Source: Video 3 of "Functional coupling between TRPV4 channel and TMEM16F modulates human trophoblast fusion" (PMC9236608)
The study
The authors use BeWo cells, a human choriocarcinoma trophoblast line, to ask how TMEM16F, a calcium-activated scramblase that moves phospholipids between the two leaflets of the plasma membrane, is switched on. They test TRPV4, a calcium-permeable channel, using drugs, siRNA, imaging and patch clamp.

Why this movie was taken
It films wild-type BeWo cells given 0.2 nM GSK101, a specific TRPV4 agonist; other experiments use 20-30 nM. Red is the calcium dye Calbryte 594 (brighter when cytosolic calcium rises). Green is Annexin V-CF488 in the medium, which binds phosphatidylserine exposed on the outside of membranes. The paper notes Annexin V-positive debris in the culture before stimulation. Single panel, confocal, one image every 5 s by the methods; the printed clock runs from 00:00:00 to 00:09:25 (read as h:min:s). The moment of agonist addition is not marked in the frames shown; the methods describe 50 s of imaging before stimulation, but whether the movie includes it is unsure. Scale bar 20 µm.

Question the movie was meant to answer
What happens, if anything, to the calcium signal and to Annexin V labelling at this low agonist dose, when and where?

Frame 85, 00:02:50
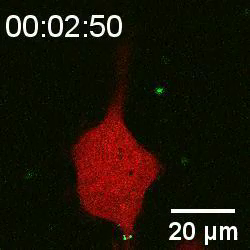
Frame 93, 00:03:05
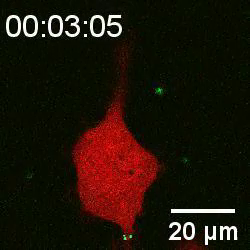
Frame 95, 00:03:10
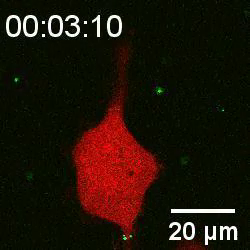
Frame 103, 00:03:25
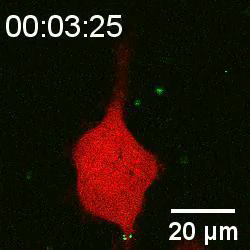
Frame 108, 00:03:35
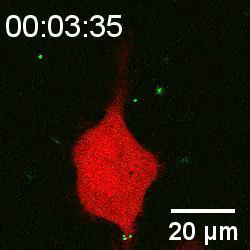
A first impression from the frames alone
Calcium stays well raised for over a minute without Annexin V outlining the membrane. Seen: Calbryte stays above half of its peak rise for roughly 80 s in the central cell, and the neighbour makes two pulses. Annexin V along both visible margins stays at background, including minutes later. Known: TMEM16F is calcium-activated and scrambling can lag the calcium rise. Inference: a global rise of this size is below the amplitude or duration TMEM16F needs, or needs higher calcium close to open TRPV4 channels, so low-dose TRPV4 signalling could be separated from lipid exposure. One confocal plane could miss exposure on the upper or lower surface.

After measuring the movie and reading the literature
Weak calcium pulse leaves main cell edge unlabelled
In the one cell filmed, a low dose of TRPV4 agonist roughly doubled the calcium signal for about 80 seconds with no phosphatidylserine label seen along the main cell edge in one focal plane, while a thin rod beside that cell did light up, which is what the paper reports.

What cannot be tested comes first. There is one wild-type low-dose movie, one measurable cell and one focal plane. No z-stack exists, and the cell was never given a strong stimulus afterwards. Cause and mechanism are therefore inference.

The calcium half of the observation holds. After merging repeated frames, the central cell's dye signal nearly doubles (F/F0 1.96), stays above half its rise for 80 s and returns to baseline with negligible clipping. The neighbour pulses at 125 and 350 s.

The Annexin V half holds for the main margin of that cell (1 of 1). Green there is unchanged after the transient and at the end. A small rise at the calcium peak is mostly explained by bleed-through. An artificial edge band of three grey levels would have shown, and the same ring measure finds the visible case: at 20 nM the rim rises by about 25 grey within 80 s and 100 by the end.

What the reader left out changes the meaning. A rod about 4 um long lights up near the left margin 25 s after the calcium half-rise and is gone about two minutes later. The paper calls it a membrane process. My evidence for attachment is mixed: its outer end stays put, but red signal in the gap barely changes with calcium. Puncta at the lower tip also brighten; they pre-exist and the paper marks them as debris. The neighbour's edge is barely in view.

The interpretation is partly supported. In this cell a twofold, 80 s rise went without visible labelling of the main membrane. Duration alone is a weak reason, since labelling is obvious within 80 s at 20 nM. Lower amplitude, or distance from open TRPV4 channels, remains possible; different dyes prevent separating them. As a general separation of low-dose signalling from lipid exposure the idea fails on the paper's count: 7 of 18 wild-type and 0 of 21 knockout cells showed local exposure. It may apply to the other 11.

The paper covers this. It describes a mild, decaying global calcium rise with local Annexin V, contrasts it with global exposure at 20 nM and plots this transient. Its knockdown cells pair a roughly twofold calcium signal with low, though not zero, Annexin V, and ionomycin labels such cells. Platelet work ties exposure to sustained high calcium; T-cell work cites a high TMEM16F threshold and a 45 s lag.

I score it low: a correct negative on one cell's main margin, already implied by the paper's figure, with the key positive event missed.

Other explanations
1. Global calcium below TMEM16F's amplitude or combined amplitude-duration need, no microdomain required (about 40% as a contributor; overlaps with the best explanation). For: F/F0 1.96 against about 6 at 20 nM (different dyes); siRNA cells. Against as a complete account: the rod, if it is part of the cell.
2. Exposure on the top or bottom surface missed by one plane (about 20%). For: no z-stack. Against: in Video 1 the rim labels readily in one plane.
3. Rod is drifting or settling debris, leaving no scrambling by this cell (about 20%). For: about 10 px gap, almost no calcium-linked red change in the gap, free debris elsewhere. Against: outer end stays at x=47-49 px for over 100 s and it appears during the calcium rise; KO 0/21.
4. This cell's main membrane cannot scramble (about 10%). For: no same-cell rescue; 11/18 WT cells showed no exposure. Against: WT cells on average label at 20 nM (n=5) and with ionomycin (siRNA controls).
5. Scrambling balanced by flippases and never accumulating (about 15%; untested).
6. Imaging insensitivity: unlikely for an edge band of 3 grey levels or more; weaker labelling is not excluded.

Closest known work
PMC9236608 (source paper, opened; nearest): same cell and transient; reports local rather than global exposure and proposes TRPV4-TMEM16F microdomains. Left as new here: only the numbers for the unlabelled margin, the 80 s half-duration and the neighbour's two pulses, in one movie.
PMC8608364 (opened in passages): platelet review. Thrombin evokes calcium spikes; PS exposure coincides with a switch to high, sustained calcium that activates TMEM16F. Same idea that spiking calcium is not enough; differs in cell type and in the mitochondrial pore as the switch.
PMC6345885 (opened in passages): Jurkat T cells with ionomycin; a PS probe labels the membrane about 45 s after calcium; states a high TMEM16F calcium threshold. Same threshold and lag idea; differs in using ionophore.
PMC12592367 (abstract only, not opened): TMEM16F reversibly externalises PS after a transient calcium rise.

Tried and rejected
Green rise at the rim during calcium as real Annexin V: mostly bleed-through (0.71 of 0.89-0.99 predicted), gone afterwards. In KO it is less clean than I first wrote: with the ring measure the 20 nM KO rim stays near 11 while calcium slowly falls, and the 0.2 nM KO rim ends at 0.75 against 0.08 at the start. KO calcium also stays raised, so this does not show labelling, but it limits how small a real signal could be excluded.
Tip puncta as exposure driven by the neighbour: they rise at about 50-130 s and from 375 s, loosely near its pulses, and are flat during the central cell's pulse. But they pre-exist, a second blob appears abruptly around 375 s, growth goes on to 500 s at low calcium, and the paper marks them as debris. Not settled; not claimed.
Sector maxima: scattered single-frame hits of 8-15 grey, more of them near the calcium peak (bleed-through and noise); the largest, 26.7 at 170 s, lasts one frame. Late sector changes reach +3.9 (facing the puncta) and otherwise stay within about -2.0 to +1.2.
Video 1 pixel count has a one-frame jump to 2,073 at 60 s, before labelling, cause unknown, ignored.
A spot count was contaminated by scale-bar text and noise and not used.

